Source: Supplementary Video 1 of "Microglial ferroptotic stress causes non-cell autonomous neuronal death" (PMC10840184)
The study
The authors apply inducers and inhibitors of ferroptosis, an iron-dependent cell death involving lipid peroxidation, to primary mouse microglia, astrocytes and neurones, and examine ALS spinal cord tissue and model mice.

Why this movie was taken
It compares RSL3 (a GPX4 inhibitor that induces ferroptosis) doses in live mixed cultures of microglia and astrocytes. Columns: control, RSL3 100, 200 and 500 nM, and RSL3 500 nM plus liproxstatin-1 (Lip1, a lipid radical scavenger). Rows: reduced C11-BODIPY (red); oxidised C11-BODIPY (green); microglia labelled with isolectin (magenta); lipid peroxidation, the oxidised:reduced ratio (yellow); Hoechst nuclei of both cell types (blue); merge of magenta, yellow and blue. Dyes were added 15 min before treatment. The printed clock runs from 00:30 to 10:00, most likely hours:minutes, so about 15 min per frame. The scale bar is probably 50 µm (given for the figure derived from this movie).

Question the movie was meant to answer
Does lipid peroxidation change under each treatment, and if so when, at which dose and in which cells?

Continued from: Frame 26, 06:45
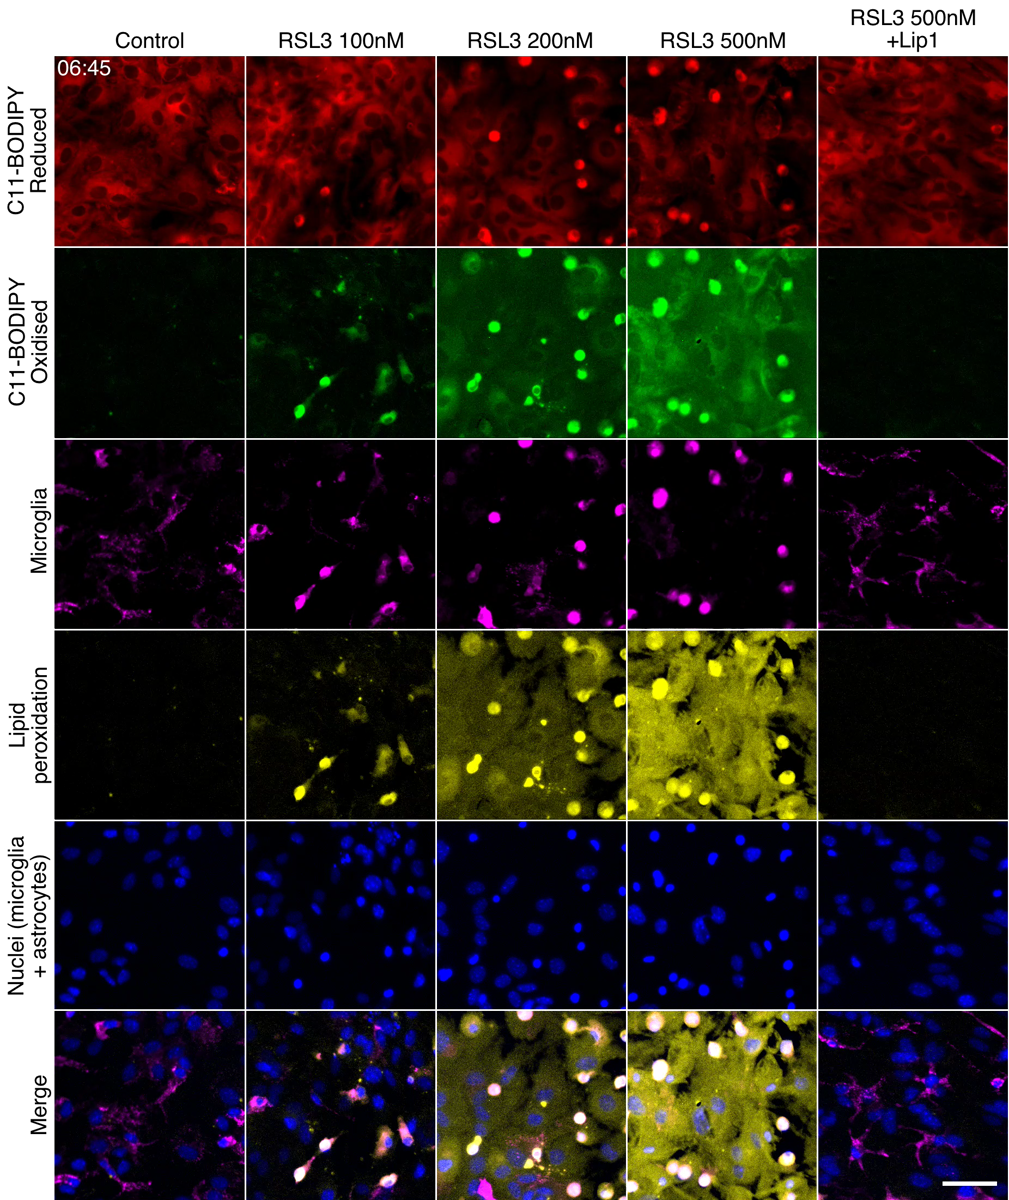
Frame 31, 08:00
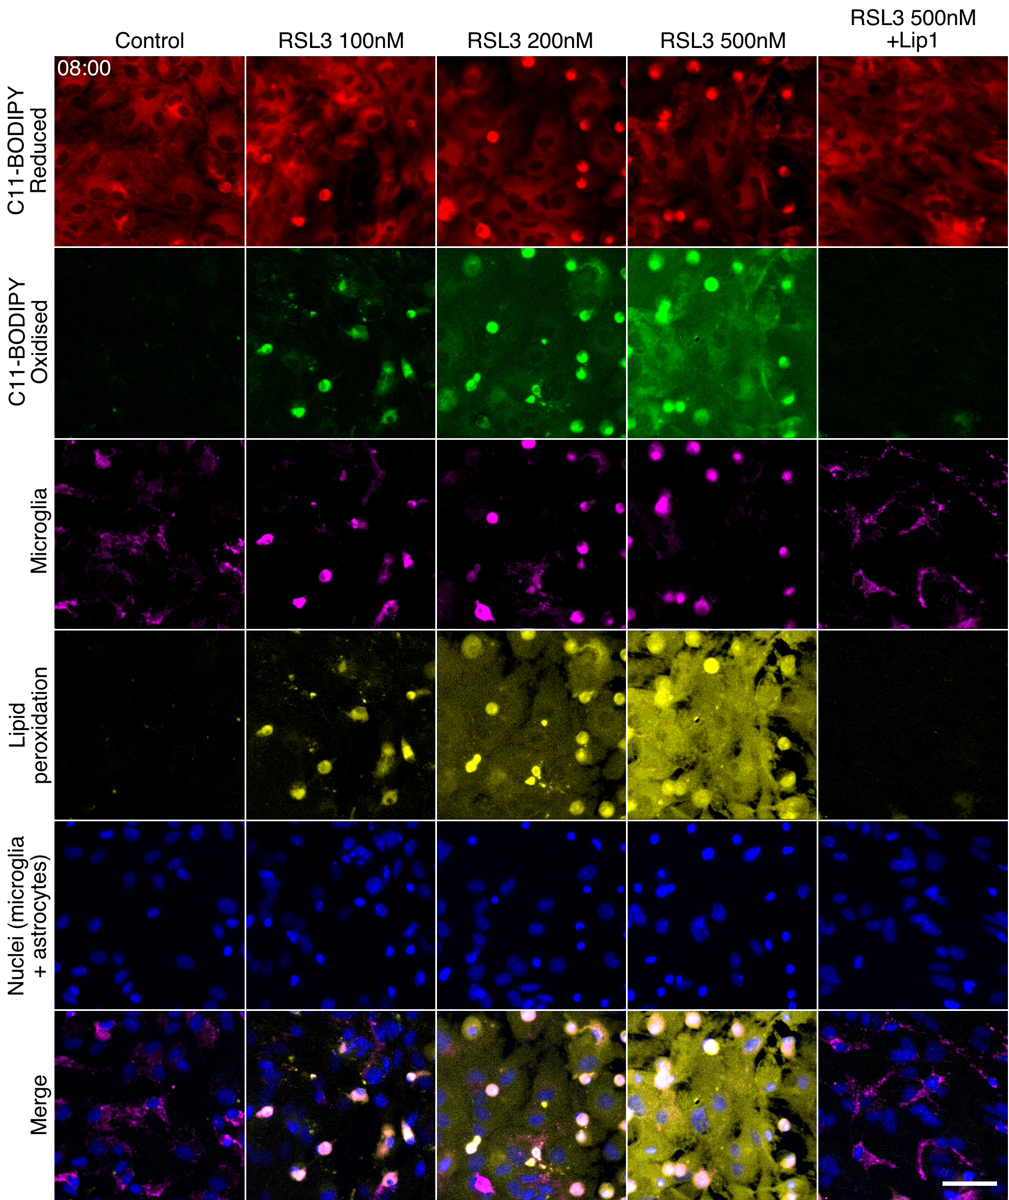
The initially rounded microglial cell at 100 nM RSL3, resistant until now, loses control of lipid peroxidation. It compacts and its ratio climbs from about 07:30, while two bright microglia near it that were joined by a thin process draw apart into round bodies. The astrocyte layer there now carries a faint haze, above control but less than a quarter of that at 200 nM, so this dose keeps exposing the weaker reserve of microglia.

At 200 nM the last resistant microglial cell still holds out. A flat oxidised cell at the field border rounds up between 07:15 and 07:45; its reduced dye roughly doubles and its ratio falls by about two fifths, though oxidised probe remains. A falling ratio here reflects dye gathering into a rounded cell, not necessarily repair.

At 500 nM the gaps along one side of the astrocyte layer widen slightly, leaving thin strands, whereas the control gap has closed, so injured astrocytes are not re-covering space. The touching microglial pair becomes irregular, and several microglia lose both ratio and isolectin signal, perhaps through leakage or shedding, though focus or bleaching could contribute.

Under Lip1, a broad, weakly isolectin-labelled cell appears from about 07:00, rich in reduced dye. Its faint oxidised haze barely raises the ratio, so protection holds.

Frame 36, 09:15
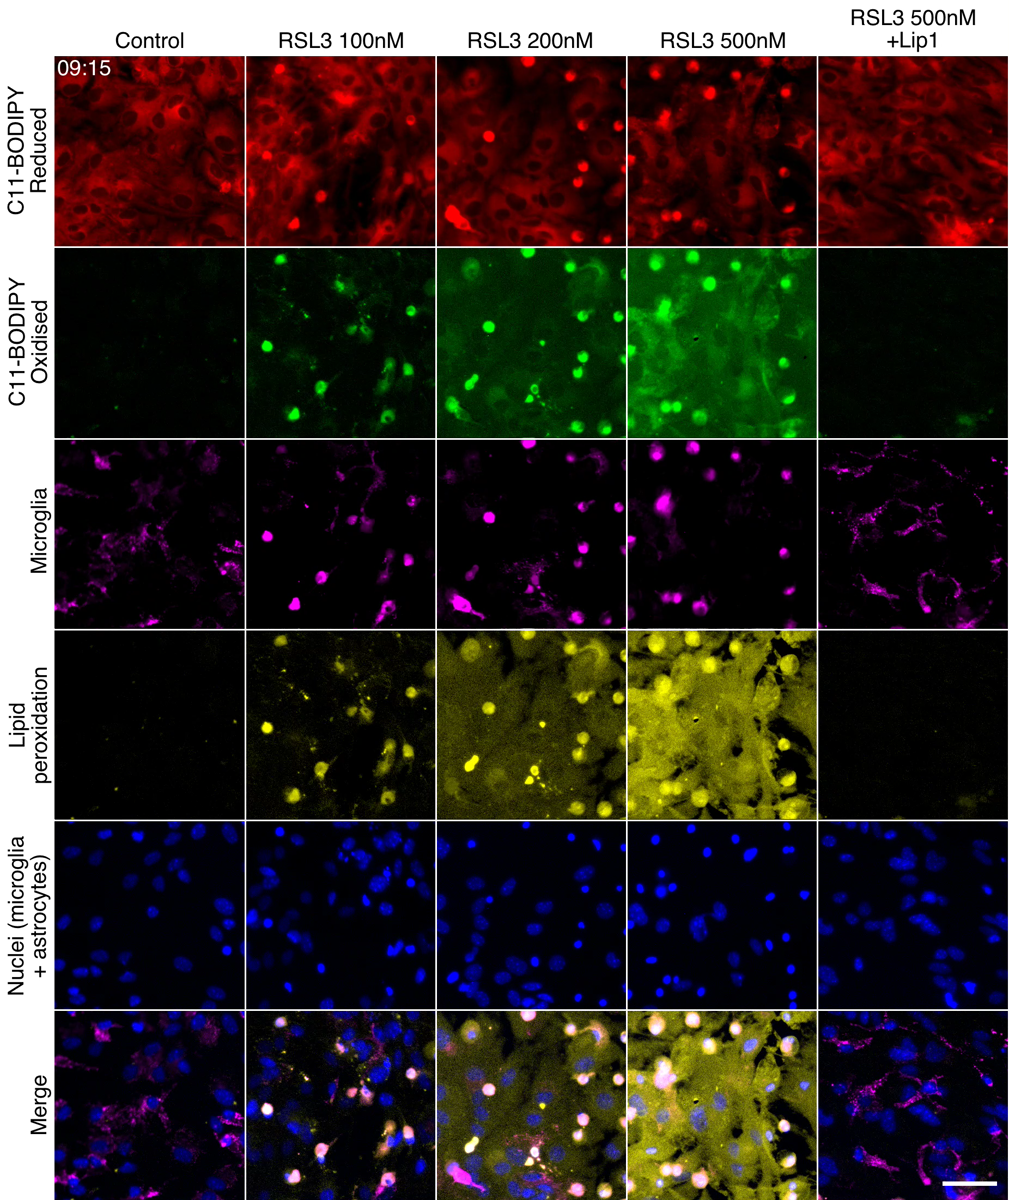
A microglial cell that still resists peroxidation can travel and touch its neighbours, while most oxidised ones have stopped. At 200 nM RSL3 the last resistant isolectin-labelled cell moves about 20 µm by 08:30 (taking the scale bar as 50 µm) and presses against the rounded, dye-rich, weakly labelled cell at the field border. Two separate nuclei show that the long dye-filled shape is two apposed cells, the resistant one trailing a tapered tail. It may be probing a damaged neighbour; no engulfment is visible, and its own ratio stays low. At 500 nM microglial outlines now change about a quarter as much per frame as in control, which fits membrane damage or energy loss, though cause is not shown.

At 100 nM two microglia near the edge become compact and bright, and another oxidised cell appears at the field border from about 08:45. One bright central cell flattens into an irregular star before its signal breaks into patches; its nucleus becomes two-lobed at 08:45, which favours disintegration over respreading. Astrocytes there show only a faint haze.

At 500 nM another large nucleus beside a gap condenses by about 08:30, so astrocyte injury is still advancing, and the brightest rounded microglial cell dims by 08:45. Lip1 still protects.

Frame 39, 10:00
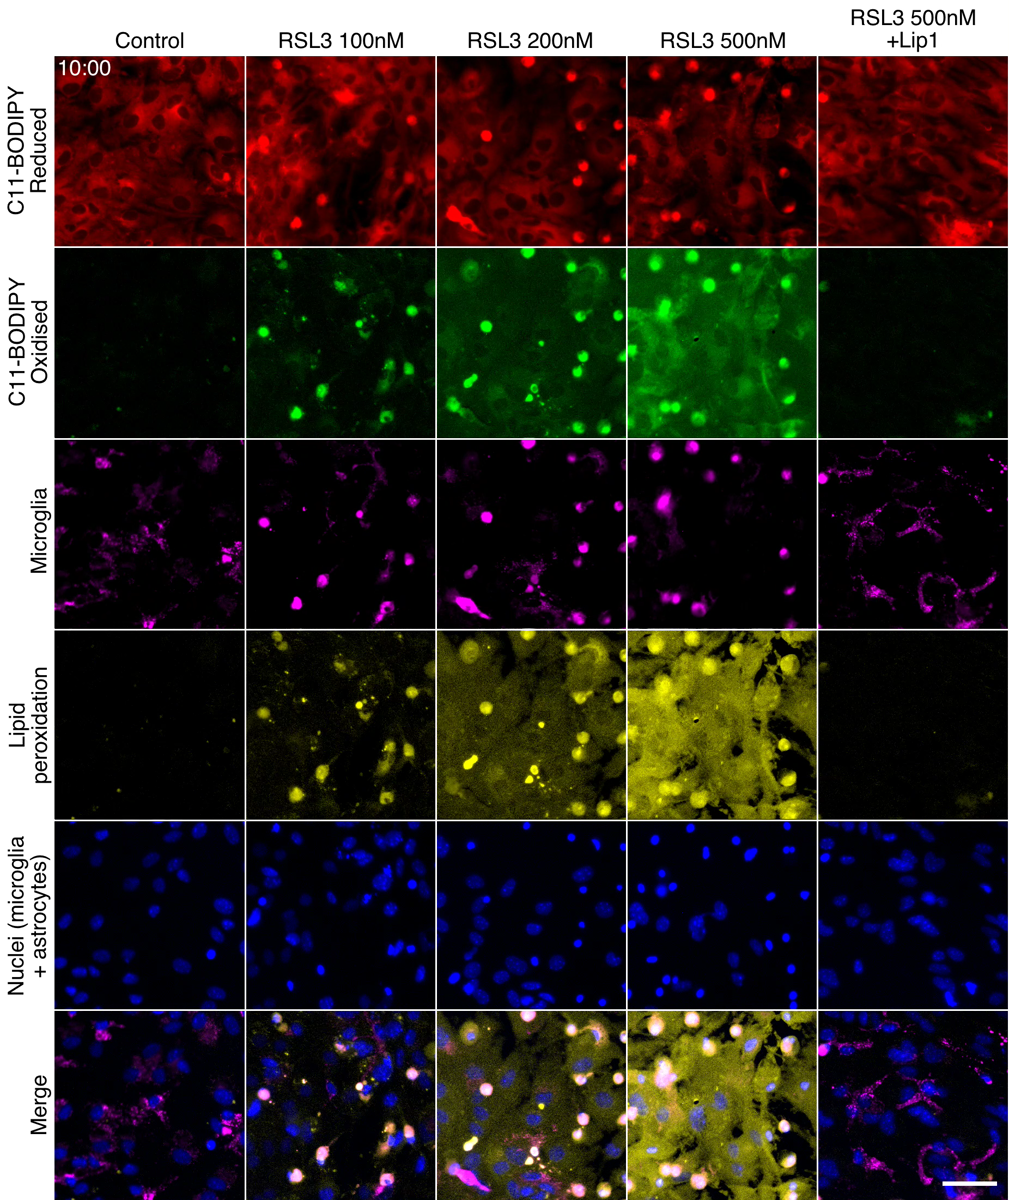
An oxidised microglial cell at 100 nM RSL3 is now probably collapsing. The central cell that had thinned and broken into patches leaves a small, intense body by 09:45, positive for isolectin and ratio, beside a fainter remnant around a lobed, irregular nucleus. This supports disintegration, though the bright body could be debris held by another microglial cell. Near the field edge, another oxidised cell resolves into two adjoining bodies, perhaps by blebbing. Nearly every labelled microglial cell there is oxidised, but one with long processes keeps a low ratio. Astrocytes show only a faint haze.

At 200 nM the last resistant microglial cell stays pressed against its dye-rich neighbour with a low ratio. At 500 nM both cell types slip slightly below their plateau, and a large astrocyte nucleus that had been shrinking becomes smaller and brighter still. A rounded microglial cell at the border of the Lip1 field shows weak ratio signal, about a fifth of that in 500 nM microglia, so protection is strong but not absolute.

Over ten hours, higher doses hastened peroxidation and drew in astrocytes, whereas the lowest exposed mainly microglia. Only 500 nM collapsed many astrocyte nuclei; some 100 nM microglia fragmented. Without a viability dye, these are strong signs of death rather than proof.

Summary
Membrane lipids in glia are constantly exposed to iron-driven oxidation. GPX4 normally detoxifies the resulting peroxides, and RSL3 blocks it, leaving backup antioxidants that probably set the lag before C11-BODIPY oxidises. At 00:30 every culture held peroxidation in check apart from scattered puncta. At 500 nM, microglia and astrocytes began oxidising together around 01:00; microglia were the strongest sources by 03:00, and the signal neared a plateau by about 04:15. From 02:45 to 03:45 several astrocytes there collapsed abruptly, their large nuclei shrinking and brightening as gaps opened. By the end about half of the large, pale nuclei had condensed. At 200 nM, single broad cells and microglia gave way from 01:45, and microglia then ran ahead of the layer; a flat cell broke up at 05:45. At 100 nM, microglia oxidised from about 03:00, and two later broke up, one with a fragmenting nucleus at 06:15, while astrocytes reached only a faint haze. Microglia became rounder and less mobile as dose increased, whereas Lip1-treated and control microglia spread into branched, motile cells.

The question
Yes: RSL3 raises lipid peroxidation earlier and in more cells as dose increases. Onset is about 01:00 at 500 nM, 01:45 at 200 nM and 03:00 at 100 nM. The two higher doses affect astrocytes and microglia; 100 nM affects mainly microglia, which fits their roughly fourfold greater RSL3 sensitivity in isolated cultures (PMC9469838). Control shows only a weak, passing early haze, and Lip1 almost completely prevents the rise, supporting dependence on lipid radicals. Frames 00:30, 02:15, 05:30 and 10:00 show this best. The answer is clear for timing, dose and Lip1 protection, but partial for cell type: weak isolectin makes flat cells ambiguous, microglia overlie astrocytes, and only one field per condition is shown. Death is not measured directly.

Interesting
One microglial cell at 200 nM keeps a low ratio, abundant reduced dye and motility to 10:00, and from 08:30 presses against a rounded neighbour; a process-bearing cell at 100 nM also stays low. They may have less reactive iron, more FSP1 or more GPX4, or have arrived recently. The resistance is clear, its cause speculative. Live iron imaging followed by staining of the same cell for FSP1 and GPX4, with an FSP1 inhibitor, would test this.

Astrocyte nuclei at 500 nM condense in single 15 min steps, two to three hours after the ratio first rose, while none does so in control, 200 nM or Lip1. This suggests a threshold beyond which astrocytes collapse, though others beside them keep pale nuclei to the end. I am confident of the condensation, less of death. A membrane-impermeant DNA dye, with Lip1 added at successive times, would locate the point of no return, and a caspase inhibitor would test whether the nuclear changes, unusual for ferroptosis, are apoptotic.

Oxidation at 100 and 200 nM appears cell by cell, without an obvious wave, although ferroptosis can spread between cells in other systems. Individual reserves may dominate here; confidence is moderate in such small fields. Tracking larger fields and testing onset times for neighbour correlation would decide.

